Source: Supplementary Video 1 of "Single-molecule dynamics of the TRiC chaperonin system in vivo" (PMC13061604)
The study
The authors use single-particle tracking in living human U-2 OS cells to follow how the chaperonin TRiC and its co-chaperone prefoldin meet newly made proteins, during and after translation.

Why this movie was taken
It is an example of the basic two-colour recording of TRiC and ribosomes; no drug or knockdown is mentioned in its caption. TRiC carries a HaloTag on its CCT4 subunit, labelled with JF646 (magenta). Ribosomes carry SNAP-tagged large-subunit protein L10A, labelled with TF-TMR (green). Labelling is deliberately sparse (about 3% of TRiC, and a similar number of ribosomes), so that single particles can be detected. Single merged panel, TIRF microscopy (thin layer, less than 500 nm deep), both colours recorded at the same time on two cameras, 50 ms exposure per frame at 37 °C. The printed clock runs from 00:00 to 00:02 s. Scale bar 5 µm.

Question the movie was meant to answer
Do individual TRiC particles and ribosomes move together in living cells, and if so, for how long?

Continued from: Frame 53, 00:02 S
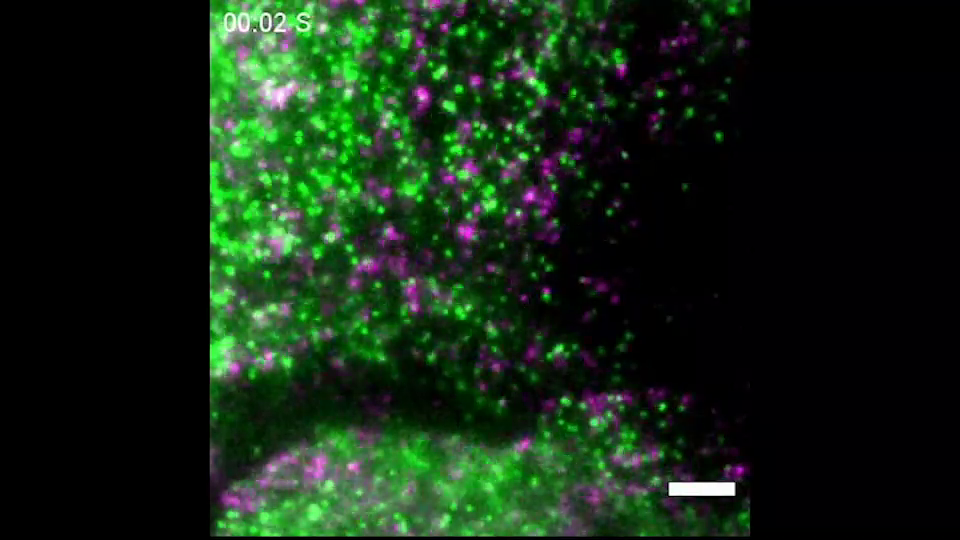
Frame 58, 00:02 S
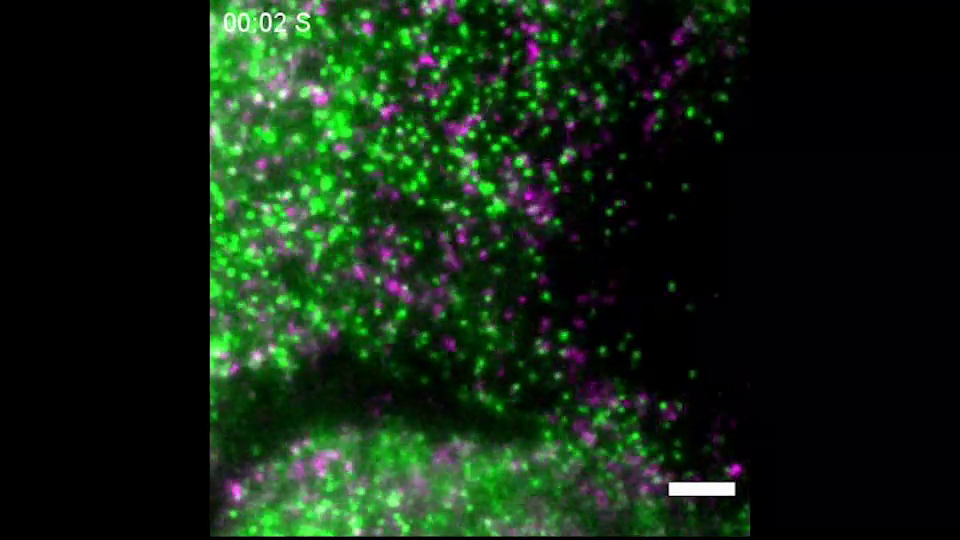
TRiC that looked confined disperses, so most of these groupings are short-lived. The patch over dense ribosomes deep in the upper cell breaks into an arc within one exposure and leaves only scattered spots by the next; I gave confinement there too much weight. Lower in the same cell, TRiC spots are replaced by a patch about 4 µm across, which is separate spots again by the end. That is too fast for assembly and probably reflects mobile particles blurring together.

Smaller sites last longer. One TRiC spot holds its place for about 200 ms without an obvious labelled ribosome, then is lost. Nearby, a TRiC spot gains strong overlap with ribosome signal and stays within about a spot width until both become diffuse. Binding at an anchored ribosome could explain this, but chance overlap could too, and there is no joint travel.

Bright peripheral ribosomes appear in the last exposure, again suggesting mobile ones, while the margin ribosome and edge-held TRiC remain fixed. Two exposures are identical.

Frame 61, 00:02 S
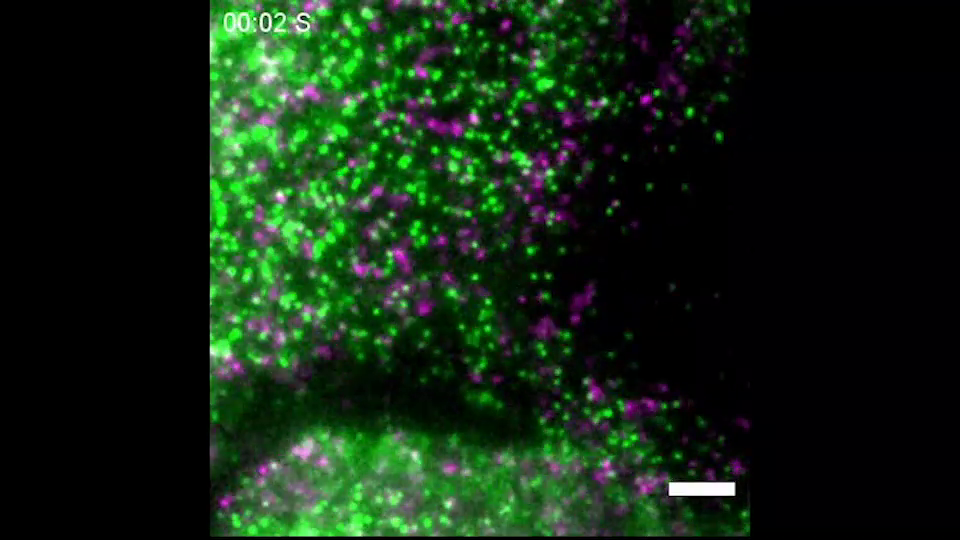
TRiC gives one of the clearer contrasts yet between brief holding and release, but without a visible partner. In the upper cell, a loose TRiC patch condenses into a bright, compact spot that keeps its place for two exposures, then spreads into a streak about 2.5 µm long. A single 1 MDa complex would hardly cover that distance in 50 ms, so several particles probably met there and dispersed. Deeper in, another TRiC spot stays put for three exposures beside ribosome signal, then shifts by less than a micrometre; the ribosomes do not clearly shift with it.

One TRiC site gains strong ribosome overlap for a single exposure, weakens and separates, as a chance encounter or very short binding would.

TRiC at the sparse edge loses about half its brightness over the last two exposures but is still in place. It has dimmed this much before, around 00:00, and recovered, so this is more likely exchange, blinking or defocus than final release. By now TRiC signal in the upper cell is less than half its starting level, probably through bleaching, so fewer partners can be seen. The margin ribosome stays fixed, and no pair demonstrates joint travel.

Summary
TRiC folds newly made proteins in an ATP-driven chamber and, from other work, can engage chains still on the ribosome; in human cells TRiC is slightly enriched at the ribosome exit tunnel, less so when translation is blocked (PMC11754096). In this movie most TRiC diffuses fast: from 00:00 to 00:02 its broad, blurred signals rearrange between 50 ms exposures, and only about one in eight TRiC spots can be followed through the first four exposures, against about half of the ribosomes. Many ribosomes move less, probably as polysomes or attached to ER or cytoskeleton, while some peripheral ones come and go. Large TRiC patches, including a ring at 00:01, form and disperse too quickly for assembly and are probably groups of mobile particles. Within this exchange, a few compact TRiC and ribosome overlaps last about 0.3–0.65 s; most separate sooner. In several, the ribosome signal ends first and TRiC stays. TRiC signal in the upper cell falls by more than half by 00:02 while ribosome signal does not, probably bleaching rather than TRiC loss.

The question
Partly. Some TRiC and ribosomes stay together in place, but no pair travels far together. The best candidates are two overlaps near the end of the gap from the start (about 0.4 and 0.5 s), two in the upper cell from late 00:00 (about 0.55–0.65 s), and two early-to-late 00:01 encounters in which a ribosome appears on or beside a held TRiC and is lost about 300 ms later. They fit TRiC on nascent chains of anchored ribosomes; granules or repeated visits remain possible. Short overlaps are weak evidence: displacing one channel still gives roughly a quarter to three quarters as many pairs lasting 150 ms or more, depending on how bleed-through is corrected. Steps of paired particles correlate somewhat more than in that control, but over displacements of only a few hundred nanometres. These are not reliable binding times, because bleaching, defocus and unlabelled partners shorten them and replacement lengthens them. Bleed-through calibration, many cells and a translation inhibitor would be needed.

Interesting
First, TRiC often stays where its ribosome signal has ended, twice in a single exposure. TRiC could remain on an unlabelled polysome neighbour, on a released chain or on another anchor, or the ribosome dye may simply have bleached. The order is clear, the cause is not; test with brighter multi-dye ribosomes and puromycin.

Second, some TRiC in the sparse periphery persists with no clear ribosome on it. One site lasts about 1.5 s and vanishes in one exposure; the other, at the lower cell's edge, varies in brightness, sometimes has ribosome signal beside it, and is still present at the end. An unlabelled ribosome, cytoskeleton, membrane or stuck dye could hold it. Test with free-dye controls, denser ribosome labelling and actin disruption.

Third, TRiC is repeatedly concentrated along the lower cell's margin while its outlines change. It weakens about as much as TRiC elsewhere, so bleaching explains the decline. The concentration could mean local client production or thicker illuminated cytoplasm; compare with an inert HaloTag protein of similar size. One margin ribosome, by contrast, moves less than 0.1 µm and never dims, so it could be anchored and translating or a granule.

